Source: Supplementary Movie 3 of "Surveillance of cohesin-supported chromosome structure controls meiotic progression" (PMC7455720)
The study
The authors remove chromosome-structure proteins from germline nuclei that are already in pachytene (the stage of meiotic prophase defined by full pairing through the synaptonemal complex, SC) and examine what the nuclei do.

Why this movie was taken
A live adult hermaphrodite carrying syp-2::AID, which lets auxin trigger degradation of the SC component SYP-2, was filmed after 2 h on 1 mM auxin. Untreated worms were filmed separately. Red is mScarlet::SYP-3, another SC component. Green is PLK-2::GFP, a polo-like kinase that can gather at chromosome ends on the nuclear envelope. Single two-colour view of the mid and late pachytene regions, mid to late from left to right. Worms were immobilised with levamisole and hydrogel; z-stacks 0.8 µm apart, 60x lens. The methods give one time point every 10 s for 7 min. No clock or scale bar is visible in the supplied frames.

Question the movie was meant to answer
After auxin treatment, what do the SC and PLK-2 signals look like in these nuclei, how do they behave over time, and does this differ with position along the germline?

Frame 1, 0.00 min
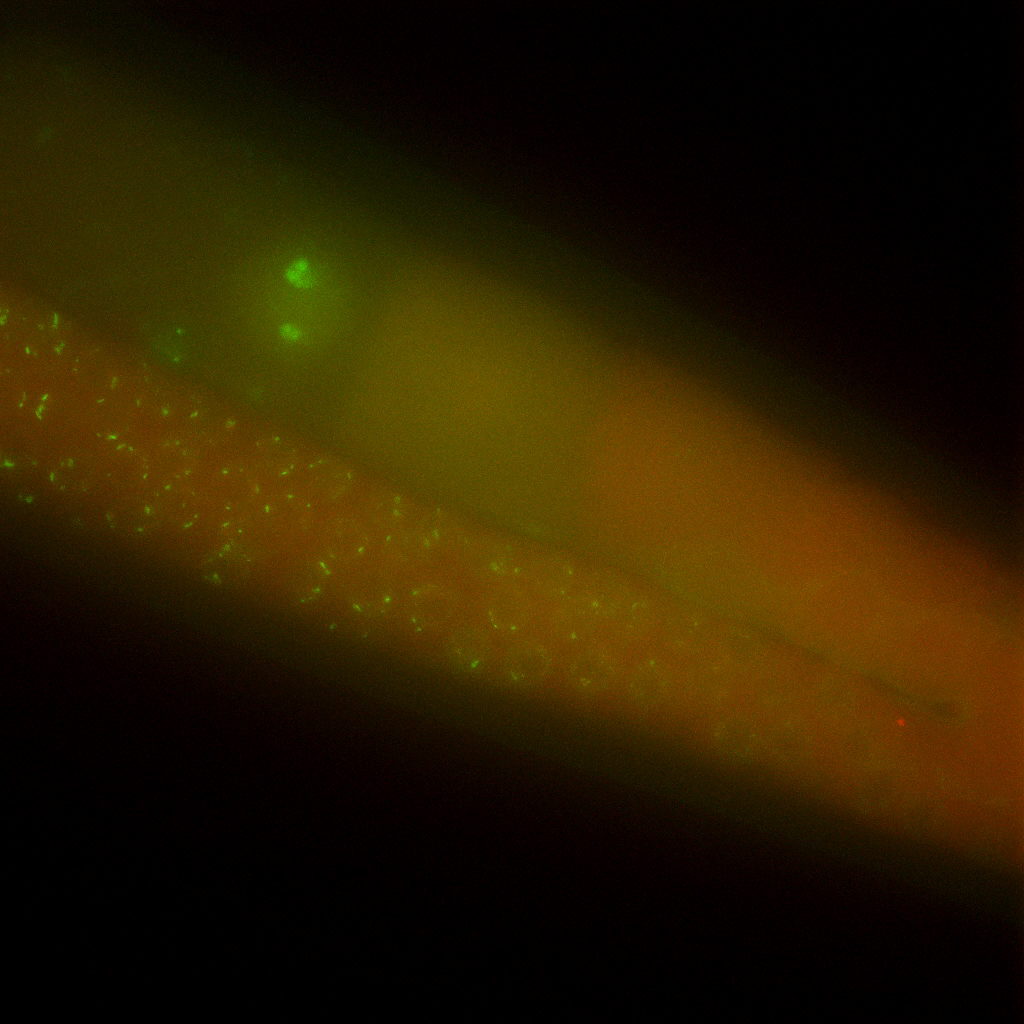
The distal gonad is a tube of germline nuclei sharing cytoplasm and ageing from mid to late pachytene toward the bend. Normally the SC, built from interdependent SYP proteins, forms ribbons that hold paired homologs together along their length. In other work, PLK-2 concentrates early in prophase at chromosome ends called pairing centers, where envelope proteins connect them to cytoplasmic dynein and drive chromosome movement; it later relocates to the SC. Removing SYP-2 after synapsis asks whether pachytene nuclei still depend on the SC to keep PLK-2 off the envelope, and until what age.

After 2 h of auxin, the SC appears largely dismantled: mScarlet::SYP-3 forms no resolvable ribbons, only haze, which may combine dispersed protein and autofluorescence. The lone SYP-3-channel spot near the bend could be an aggregate or unrelated. In the younger nuclei PLK-2 is gathered into bright dots and short patches, several outlining nuclear rims, as expected for pairing centers on the envelope. These weaken along the arm, and the latest nuclei show only faint, diffuse PLK-2, so the response appears age-dependent, although focal depth may contribute. The two large PLK-2 bodies lie in the neighbouring tissue, probably a proximal oocyte or embryo, outside the pachytene population. One frame cannot show whether the patches move.

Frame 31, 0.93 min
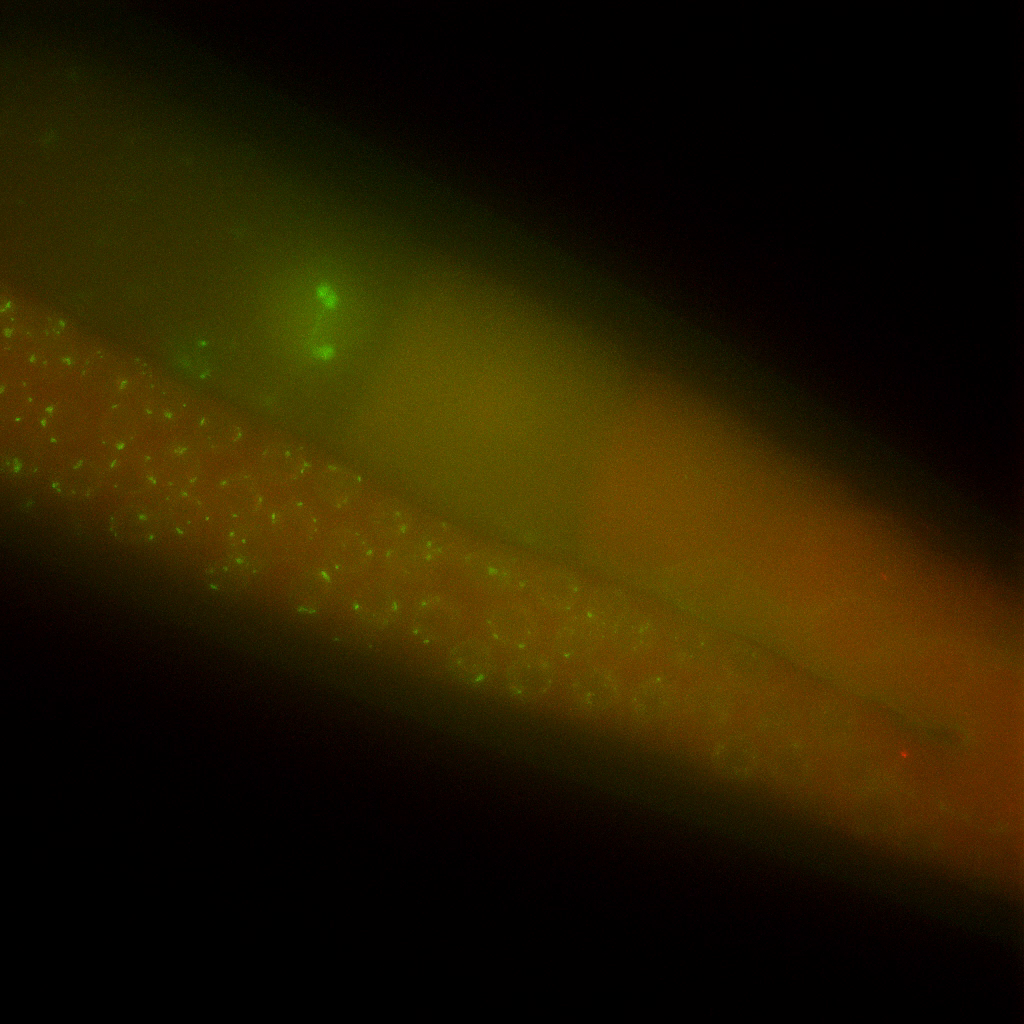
The younger pachytene nuclei keep PLK-2 in discrete patches, and these patches are now seen to move. Within a minute, neighbouring dots change spacing and shape, some short streaks become compact, and the rearrangement differs between nuclei. Shared tissue drift, strongest near the bend, cannot account for that. The movement fits chromosome ends sliding along the envelope, probably pulled by dynein, though small focal changes could also reshape patches. In somewhat older nuclei, several rim patches largely hold their places once drift is allowed for. The latest nuclei still show only faint rims and diffuse PLK-2, supporting age dependence. No SYP-3 ribbons re-form, and the SYP-3-channel spot simply travels with the tissue.

The two large PLK-2 bodies are better read as probable spindle poles in a dividing embryonic cell than as an oocyte structure: a thin strand now lies between them, although their separation barely changes.

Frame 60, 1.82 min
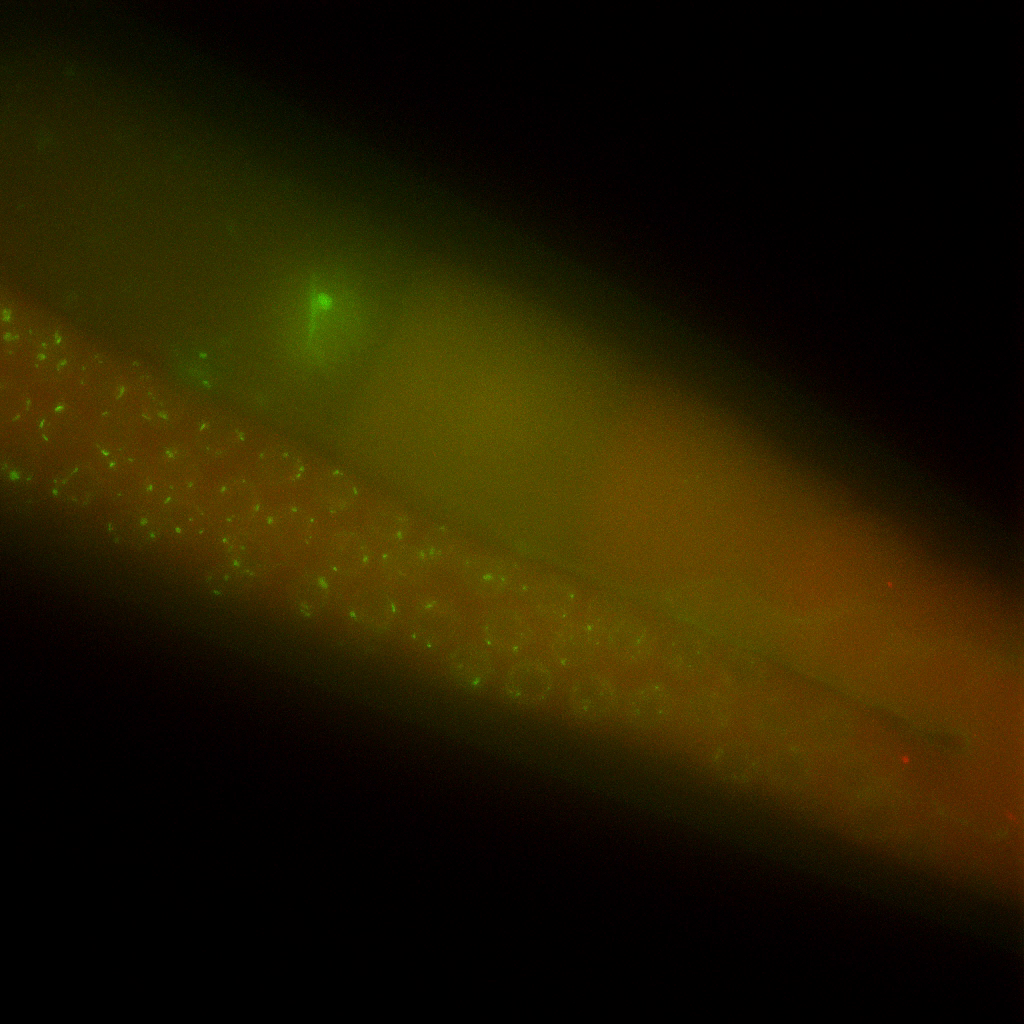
The younger pachytene nuclei keep PLK-2 on the envelope and keep rearranging it. The youngest nuclei again change patch spacing and shape, and one now carries an elongated streak, which could be a stretched patch or neighbouring chromosome ends drawn into line. Slightly older nuclei retain several rim patches in nearly the same arrangement, so mobility still varies between nuclei. One of these nuclei shows a clearer dotted PLK-2 rim, probably partly because it has come into better focus. The latest nuclei do not gain bright patches and SYP-3 ribbons do not return, so the age boundary holds over this interval.

In the neighbouring tissue, the two PLK-2 bodies give way within about 20 s to a short bar with a faint streak, then to one compact body beside a straight line. That could be division progressing or a spindle tilting through focus, so my earlier reading of the pair as spindle poles is less secure: some of this PLK-2 may be on chromosomes.

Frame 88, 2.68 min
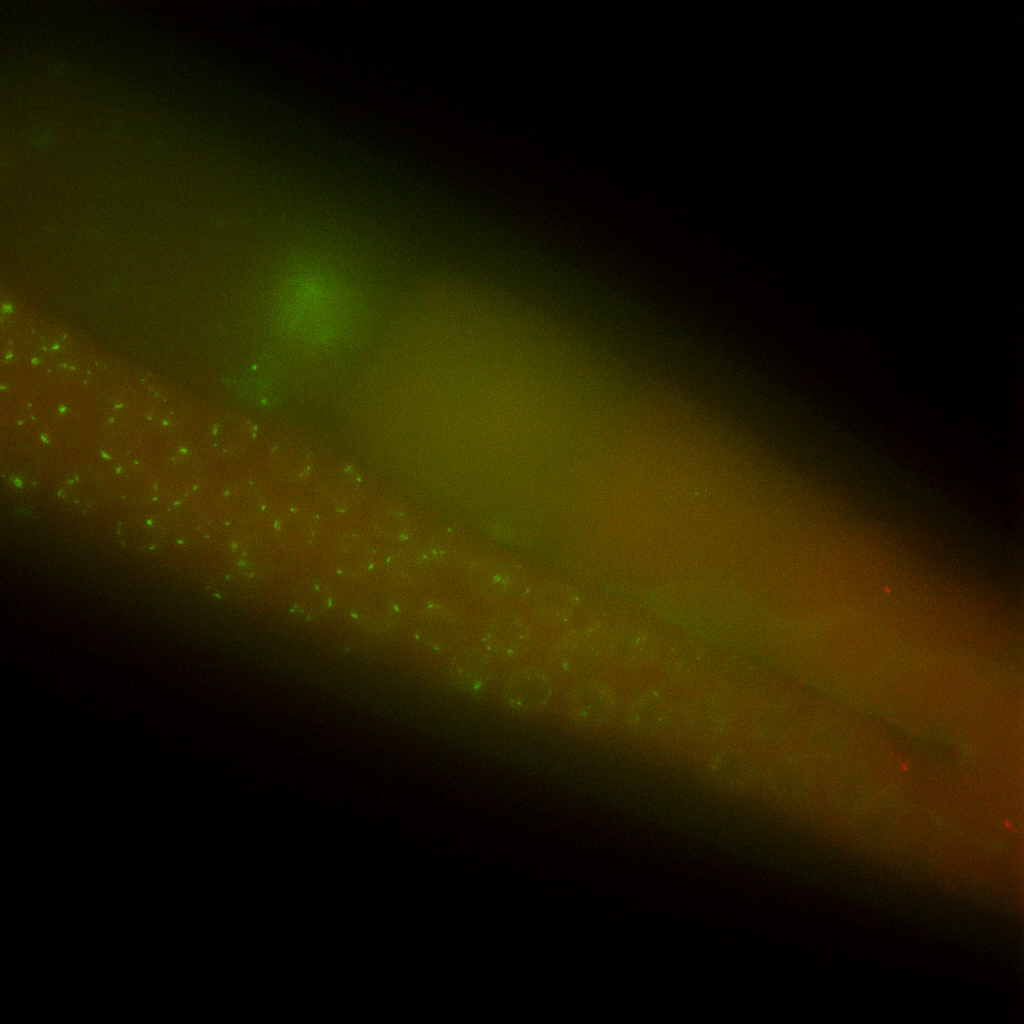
The younger pachytene nuclei keep remodelling their PLK-2 patches on the envelope. The elongated streak in one of the youngest nuclei has resolved into a cluster of dots, which favours neighbouring chromosome ends briefly drawn into line over one stretched patch, though focus could contribute. In a nucleus farther along, one large patch becomes two-lobed near 2.4 min and then splits into two that move apart, so chromosome ends that share a patch can separate again within seconds. Toward late pachytene, a row of nuclei shows dotted PLK-2 rims whose brightest patches stay at nearly the same sites, so these ends are probably less mobile. Beyond them PLK-2 stays faint, and the age boundary persists. SYP-3 ribbons remain absent. My "lone" SYP-3-channel spot is one of at least three, one outside the pachytene arm, so these spots say little about SC in late nuclei.

In the neighbouring tissue, the compact PLK-2 body and line fade into a diffuse cloud, through division progress or loss of focus. A nearby PLK-2 pair in faint haze moves toward it, covering more than a nuclear diameter and far outpacing the germline, with its spacing not lastingly changed. One member, then the other, briefly appears doubled while the pair travels, probably because it moves during a z-stack. It may be a pair of centrosomes travelling with an embryonic nucleus, but its identity is unproven.

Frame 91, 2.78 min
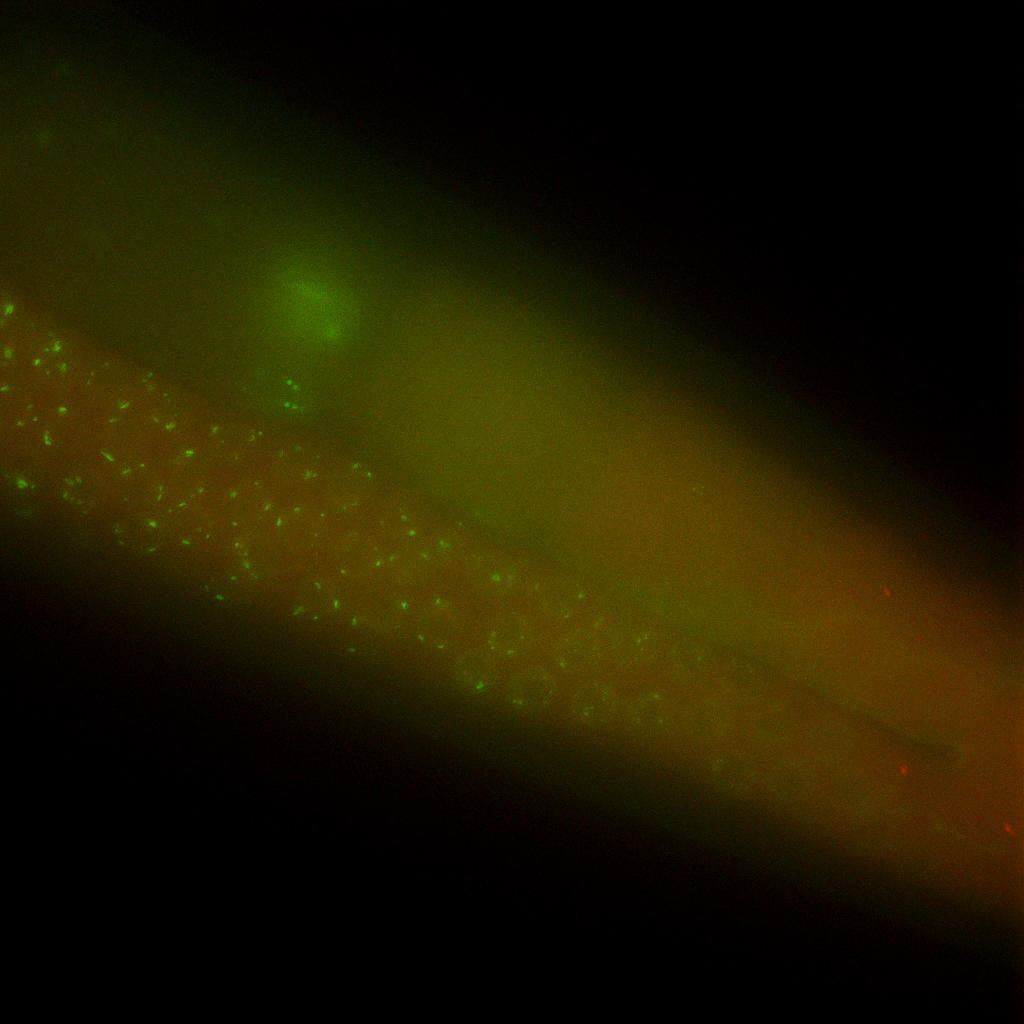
Between consecutive time points about ten seconds apart, the younger pachytene nuclei make small, uneven adjustments to their PLK-2 patches: some neighbouring dots draw closer, while others simply drift with the tissue. This fits chromosome ends moving independently along the envelope, although focus could explain individual changes. The dotted rims toward late pachytene keep their brightest patches in place, the latest nuclei remain faint, and no SYP-3 ribbons return.

In the neighbouring tissue, the fast PLK-2 pair jumps onward by more than half a germline nuclear diameter, its two members closing together and each becoming a doublet. The doublets are offset roughly along the direction of travel, so movement during z-stack acquisition could produce them; I would not read them as centrosomes splitting. Nearby, a line and compact body reappear within the cloud, so their earlier fading was more likely focus or tilt than division progress.

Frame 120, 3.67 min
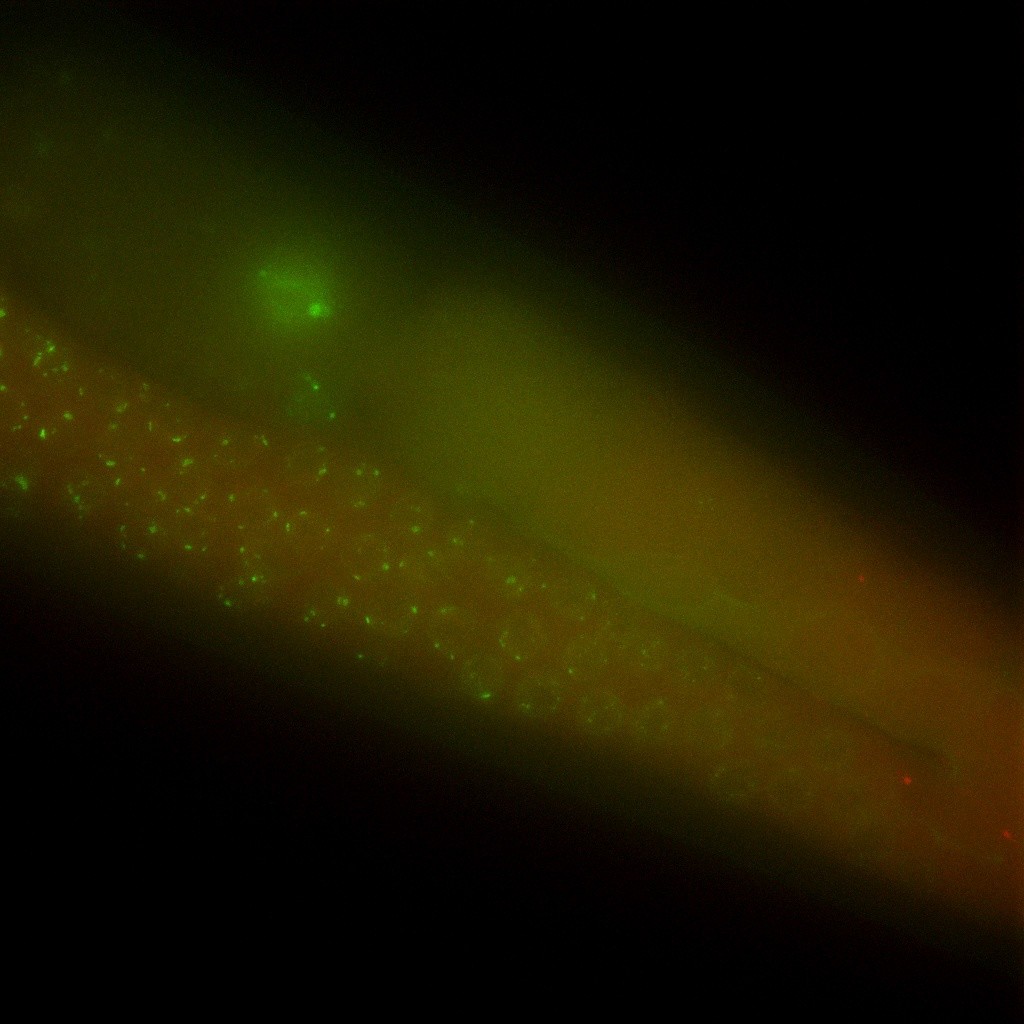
The younger pachytene nuclei keep PLK-2 on the envelope and continue to shift it within each nucleus, so the chromosome ends probably remain mobile. The streak in one of the youngest nuclei shortens. In a nucleus farther along, two patches that had separated converge again and lie touching by about 3.5 min, so separated ends can meet again. Tissue drift would carry patches along but not reorder them, though focus may contribute. Toward late pachytene, dotted rims hold their pattern and the latest nuclei stay faint. SYP-3 ribbons do not return.

In the neighbouring tissue, the fast PLK-2 pair slows, then widens and tilts, compatible with centrosomes separating around an embryonic nucleus or a pair rotating into view. Its doublets resolve into single dots at the next time point, as expected if they came from motion during acquisition; one dot only smears again when the pair shifts. The nearby compact body brightens and a smaller one appears across the cloud, with the line running roughly between them; this makes a spindle with two poles plausible again, but unproven.

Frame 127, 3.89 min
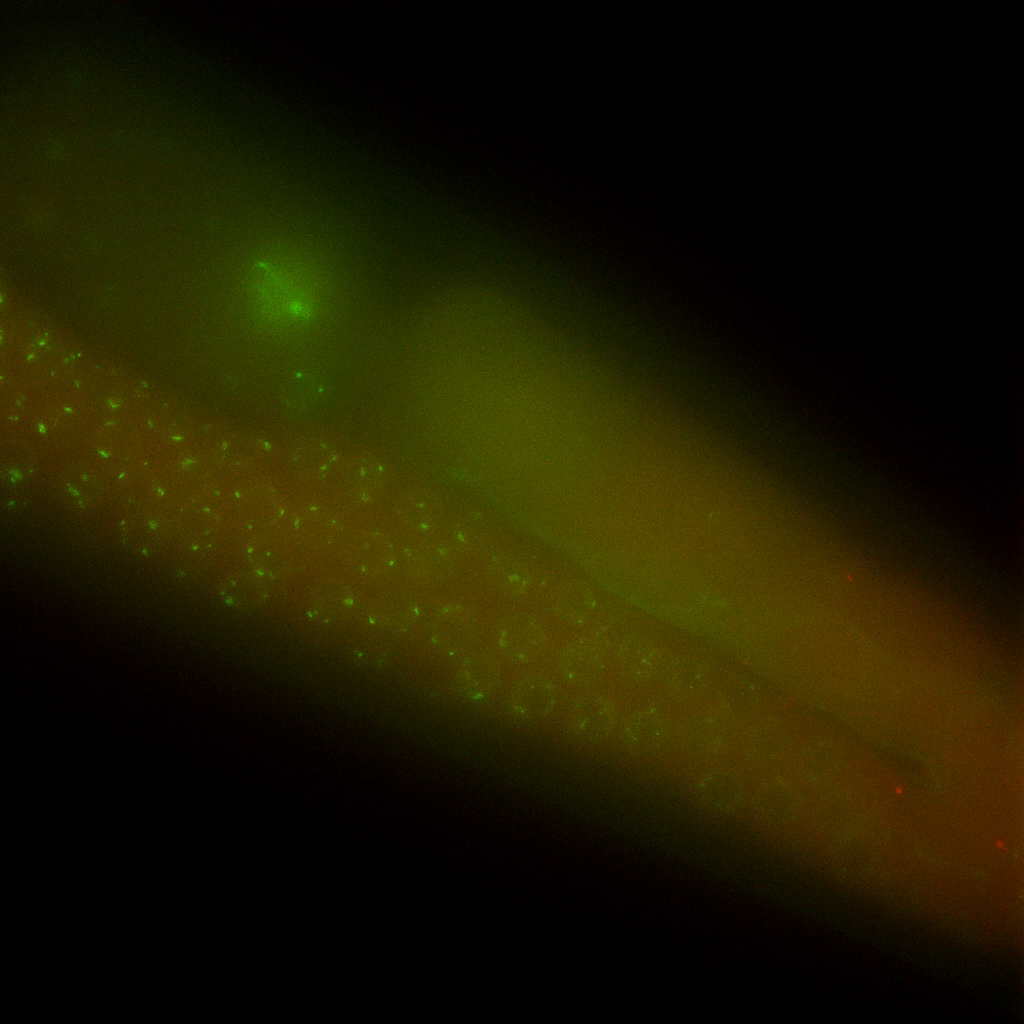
The younger pachytene nuclei keep PLK-2 on the envelope and again make small, uneven rearrangements. In one, a short streak shifts and tilts; in another, the loose file of dots draws into a more continuous patch. Neighbouring nuclei mostly drift with the tissue. This still fits locally mobile chromosome ends, though focus could produce individual changes. Toward late pachytene, the dotted rims keep their pattern, PLK-2 stays faint in the oldest nuclei, and no SYP-3 ribbons re-form, so the age boundary holds.

In the neighbouring tissue, the large and small PLK-2 bodies swing progressively around each other, and the line between them turns with them. That coordinated turn favours one connected structure, probably an embryonic spindle rotating or tilting; the slightly shorter separation gives no sign of spindle elongation. The nearby pair, on the edge of a faint round haze, also turns but draws closer together, so its earlier widening looks more like rotation than sustained centrosome separation.

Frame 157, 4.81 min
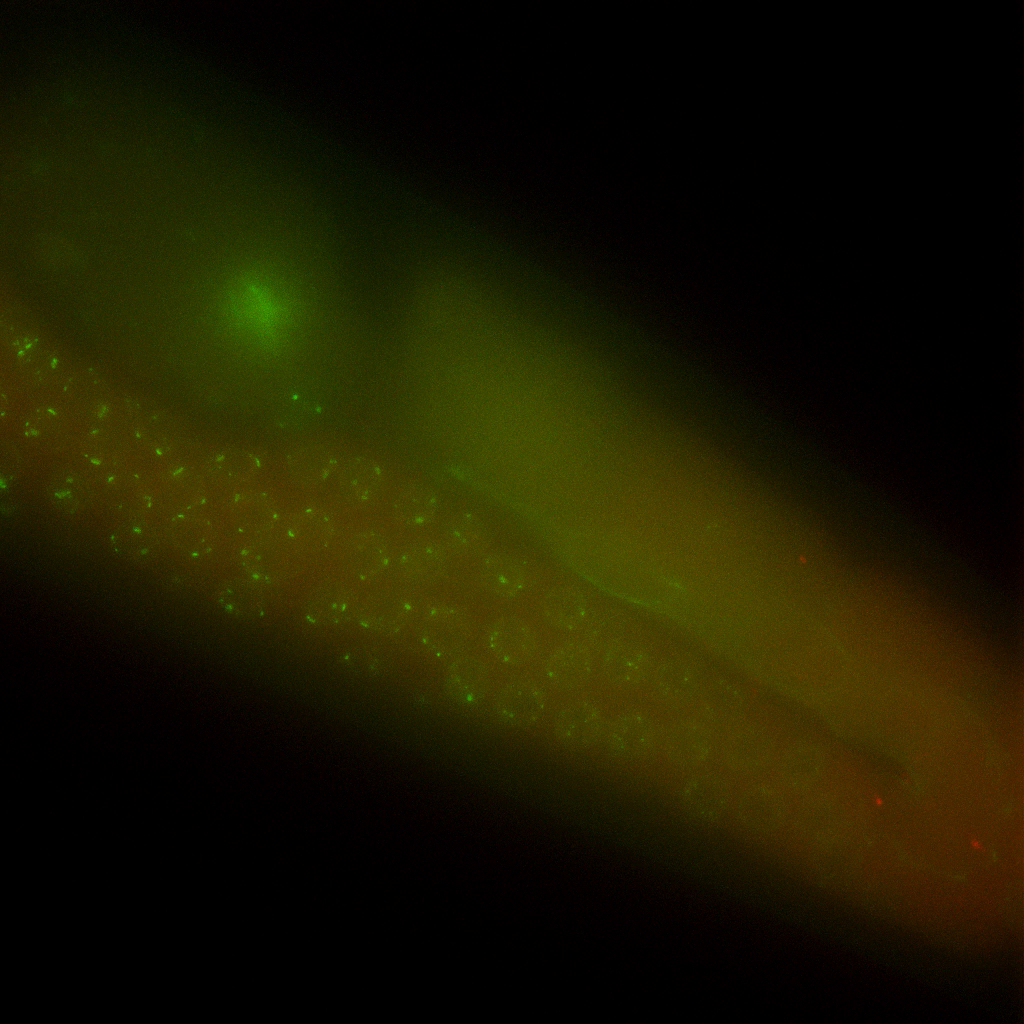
The younger pachytene nuclei still concentrate PLK-2 on the envelope and remodel its patches over nearly a minute. At the youngest edge, one group becomes a tighter set of short streaks. In the nucleus whose two patches had come together, they line up as one body near 4.1 min, part clearly by 4.4 min and then lie side by side, so chromosome ends there meet without staying joined. In another nucleus PLK-2 goes from a compact patch to dots strung along one side of the rim, consistent with ends sliding along the envelope, although focus may reveal additional dots. The dotted rims toward late pachytene stay as distinct as before and keep their strongest patches near the same sites, so these ends still look comparatively steady. The oldest nuclei gain no bright PLK-2 patches and SYP-3 ribbons remain absent.

In the neighbouring tissue, the larger PLK-2 body fades gradually, leaving a short line within a diffuse cloud. Because similar fading reversed earlier, a spindle tilting out of focus seems likelier than spindle disassembly, though division progress remains possible. The nearby PLK-2 pair keeps its spacing and moves largely with the tissue, giving no sign of centrosome separation.

